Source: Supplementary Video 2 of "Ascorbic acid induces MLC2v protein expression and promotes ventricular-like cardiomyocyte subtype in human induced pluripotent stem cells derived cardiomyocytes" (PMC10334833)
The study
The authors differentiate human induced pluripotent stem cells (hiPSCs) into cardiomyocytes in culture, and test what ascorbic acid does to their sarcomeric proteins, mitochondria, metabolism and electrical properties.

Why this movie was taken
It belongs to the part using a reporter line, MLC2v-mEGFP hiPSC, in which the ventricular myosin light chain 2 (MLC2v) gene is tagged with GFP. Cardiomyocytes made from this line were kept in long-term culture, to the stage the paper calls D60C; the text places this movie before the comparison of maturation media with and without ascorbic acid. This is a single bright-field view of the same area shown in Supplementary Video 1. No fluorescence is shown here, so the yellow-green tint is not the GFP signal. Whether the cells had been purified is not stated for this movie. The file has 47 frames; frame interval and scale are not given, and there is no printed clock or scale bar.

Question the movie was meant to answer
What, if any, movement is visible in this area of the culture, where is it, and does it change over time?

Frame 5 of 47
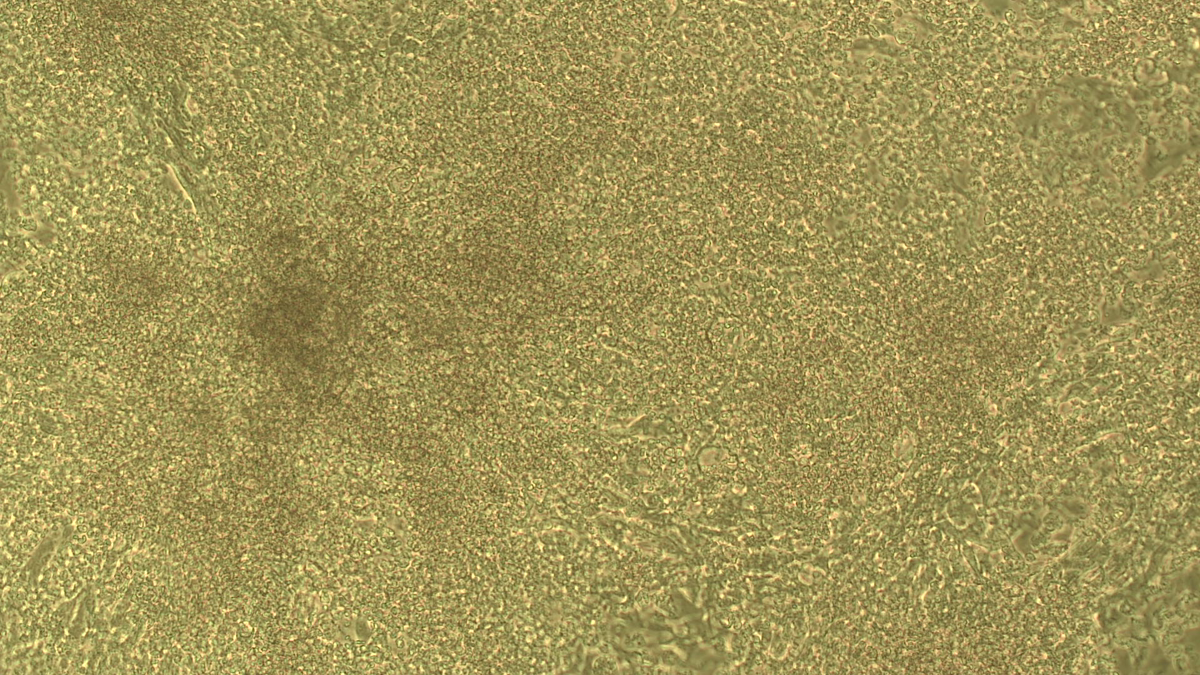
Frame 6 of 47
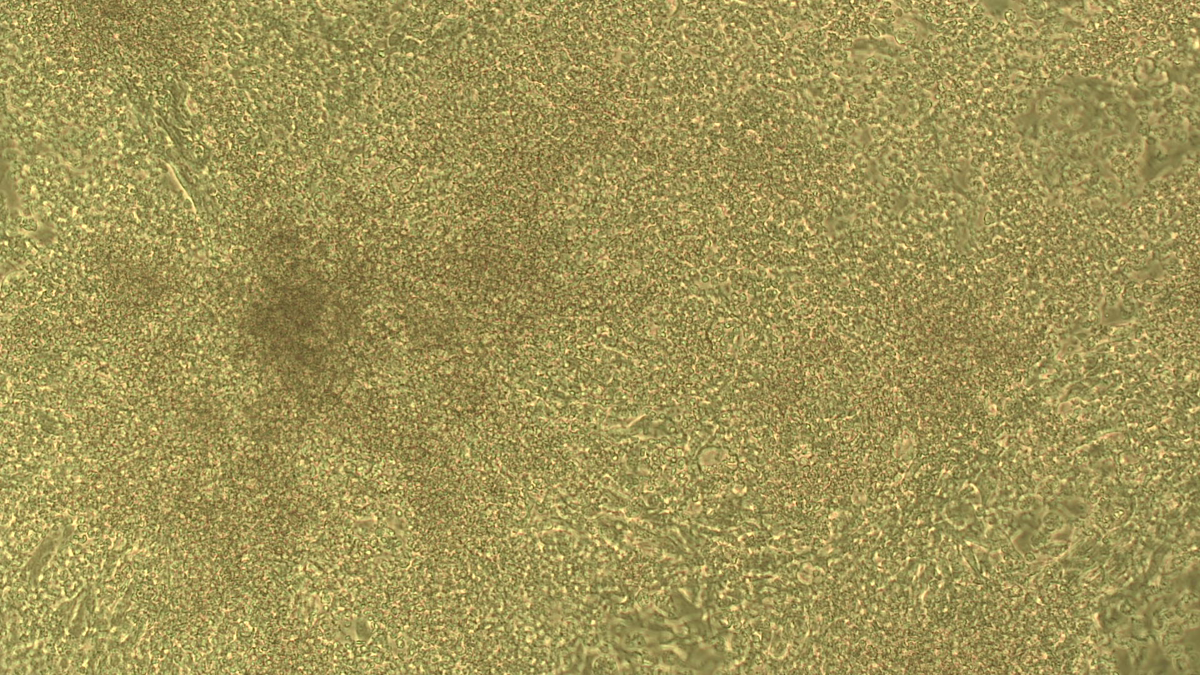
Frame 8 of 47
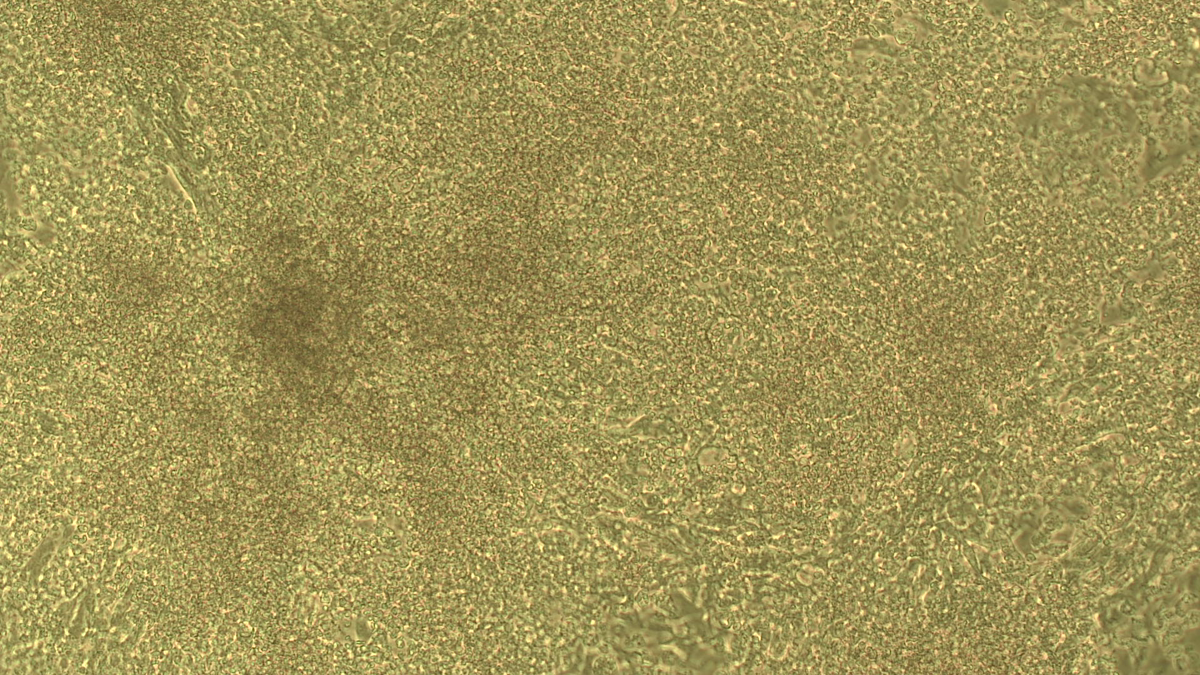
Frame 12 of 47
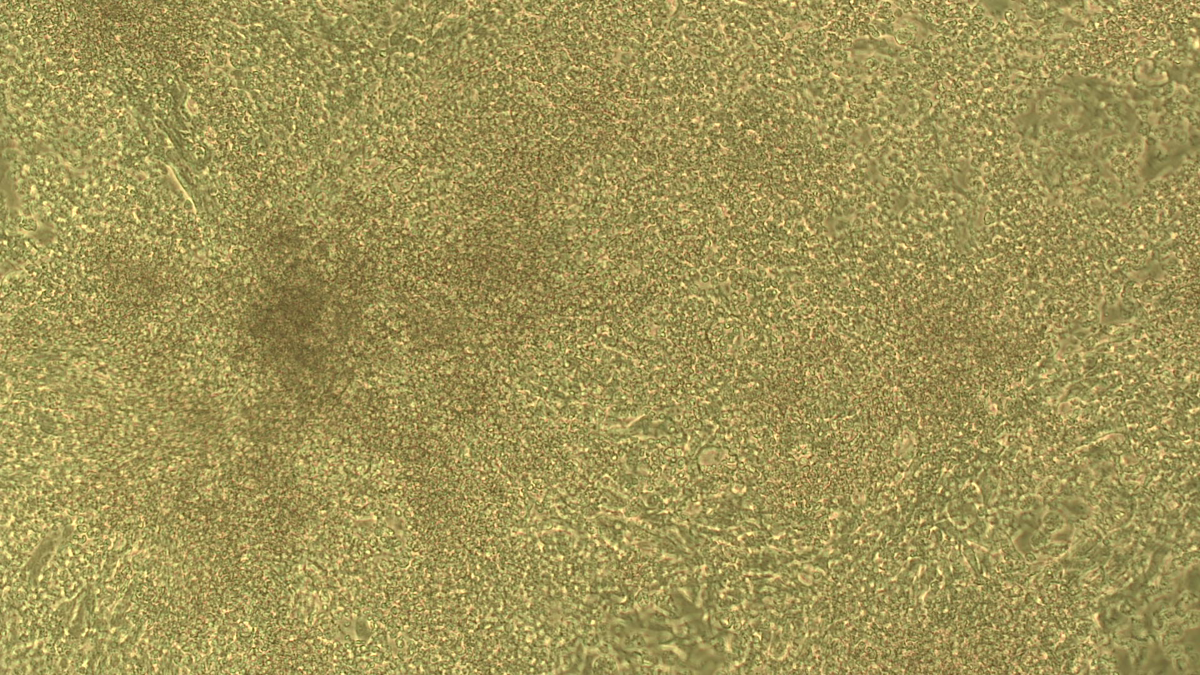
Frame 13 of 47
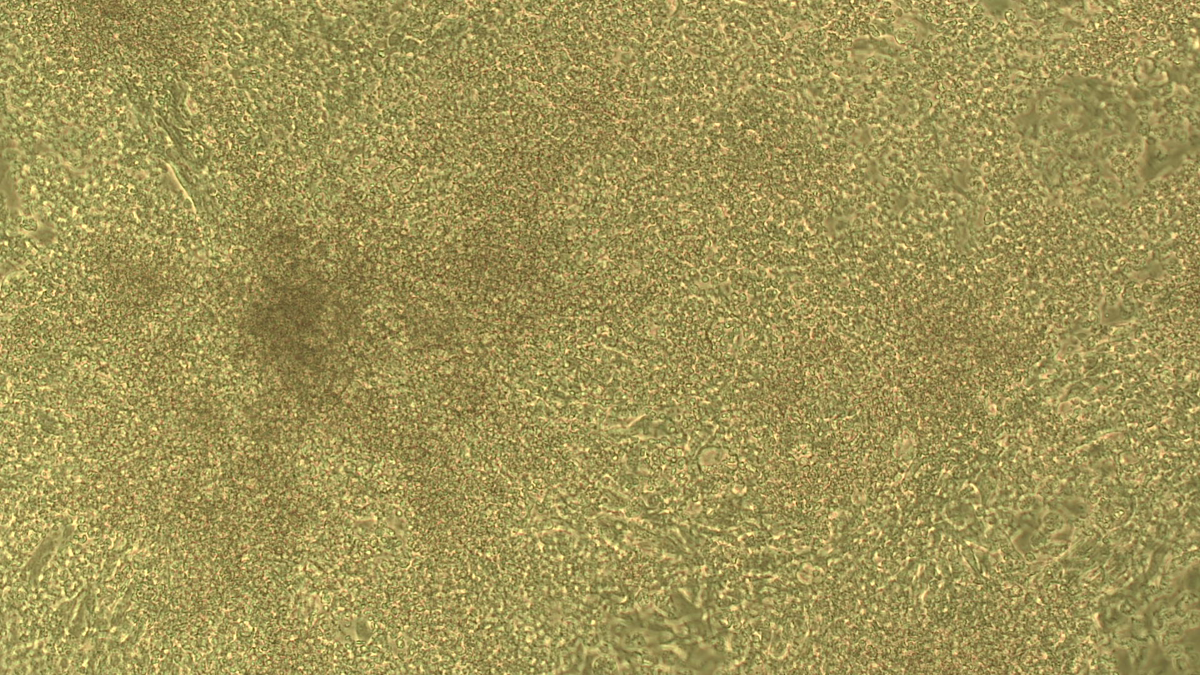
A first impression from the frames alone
The leading sheet moves first in all five beats, slides away from the mound, then reverses while the rest of the tissue is still contracting. By frame-by-frame comparison in the notes, this sheet moves first at frames 4, 12, 21, 33 and 41. In frame 41 it moves while the mound and far margin are still at rest. At the peaks (6, 13, 22, 34, 43) it has lost its outward shift or been drawn back toward the mound, and the strip between is stretched. The order is fixed across intervals of 8 to 12 frames. Established: coupled cells of unequal strength on a firm surface can restretch one another, and mechanical order can differ from electrical order. Inference: this is either the first-excited region with a short contraction, or a weak, lightly restrained region that yields first and is then overpowered. A brief early contraction later restretched by stronger neighbours would waste work, so it bears on how uniformly the tissue has matured.

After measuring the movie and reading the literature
Early-moving heart-cell patch is drawn back mid-beat
In all ten beats recorded from one field of stem-cell-derived heart cells (five in each of two movies), a patch at one side shifts first and then returns while neighbouring patches are still contracting, which fits uneven timing of contraction between spots, although the cause was not tested.

What was not tested comes first. There is no voltage, calcium, pacing or force record, so the reason for the movement is inference. There is one field of one culture.

The culture beats five times in the bright-field movie and five times in a separate GFP recording of the same field. In all ten beats the sheet at lower left first slides left, away from the dark mound, then gives back that shift while other tissue is still displaced. Bright-field shifts of 0.3-2.0 px stand well above the resting scatter of 0.01-0.03 px, and imposed shifts are recovered within about 0.04 px. The inner sheet ends on the mound side of rest in ten of ten beats. The outer sheet passes rest in only three of five bright-field beats, and in GFP by less than about two resting SDs, so return is secure and overshoot there is not.

Two details of the first reading fail. The sheet has the largest early movement but is not alone: spots near the bottom edge reach a larger share of their own movement as early, and the lower-right margin moves slightly in frame 41. The strip between sheet and mound is stretched most early, not at the peak.

Strain shows where tissue shortens. The left-edge spot and one at (310,500) shorten early and lose it by the peak. The mound does the opposite: stretched early, shortened at the peak, in five of five bright-field beats. In GFP the mound is shortened at all five peaks and stretched early in four of five. So the sheet is probably carried toward the left edge and then drawn back as the mound contracts.

Several measurements limit this. Only (310,500), one of five early spots, clearly lengthens past rest, and in GFP that is within noise. One early spot keeps part of its shortening. The top-left corner and (850,570) are both early and strong, so timing is graded rather than two-class. Early relaxation cannot be told from restretch, nor first excitation from weakness. Frame spacing looks uneven, which forbids velocities. GFP does not sort early from late spots, so a maturation link is unsupported. Camera readout is excluded by matched rows.

The source paper shows these movies only as contracting cells, in passages read and Figure 9. Multi-site onset and possible passive stretch in such sheets are published (PMC7511828), and early shortening with rebound is known in ventricles (PMC10716988). This is a real, repeatable, small new case of a known kind.

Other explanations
1. Simultaneous excitation, with a weak or compliant region overpowered by slower, stronger spots (about 25%). FOR: three early spots at lower left shorten about 1% against 2-4% at the mound and lower right; slow force rise at the mound would give the same order. AGAINST: the mound is stretched, not shortening, in 5/5 early bright-field frames. Not excluded.
2. Ordinary travelling activation across the field (about 15% as sole cause; overlaps the main reading). FOR: tissue right of the mound lags. AGAINST: separate spots at top, lower left and lower right shorten in the same early frames. Not excluded, since frame timing is coarse and uneven.
3. Rolling shutter, focus, drift or compression (under 3%). In matched rows, fr 12 shows 1.16 px in the sheet and 0.08 right of the mound; fr 13 shows 0.20 and 0.94. No whole-frame shift. The same order is seen in an independent recording.
4. Early spots are MLC2v-poor and late spots MLC2v-rich. Texture-filtered GFP: mound 1.39, top left 1.29, but lower right 0.56; early spots 0.68-0.99. Inconsistent and confounded by thickness: not supported.

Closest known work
Nearest: PMC7511828 (opened), hiPSC-CM sheets with field potentials and motion vectors. SAME: spontaneous contraction begins at multiple sites, mechanical order does not follow electrical order, and the authors suggest a region may be passively stretched. DIFFERS / what is left as new: fixed spots whose early shortening is lost while a neighbouring mound, first stretched, contracts, in 10 of 10 beats of one field. I read passages, not the whole paper.
PMC10716988 (opened): early shortening then rebound stretch of earlier-activated ventricular wall. SAME sequence; DIFFERS: whole heart and model.
PMC13492994 (opened): strain, asynchrony and heterogeneity metrics in hiPSC-CM microbundles. SAME kind of analysis; passages read do not describe rebound of an early spot.
PMC13574337 (opened): sarcomere tug-of-war in hiPSC-CMs. SAME competition idea; DIFFERS: within single cells and largely random from beat to beat.

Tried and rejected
Drift and frame duplication: do not explain it. Rolling shutter: rejected by matched rows. Early frames as weak copies of the peak: rejected. GFP content sorting early from late spots: inconsistent. A clean split into early-weak and late-strong spots, made in my first draft: rejected after a check, since top left and (850,570) are early and strong. Strain past rest in the GFP movie: inconclusive, noise 0.3-0.6%. Beat period and velocity: not reported (uneven frames, no clock). Searches 16, 17, 21, 22, 27-29, 31 gave only the related papers named.

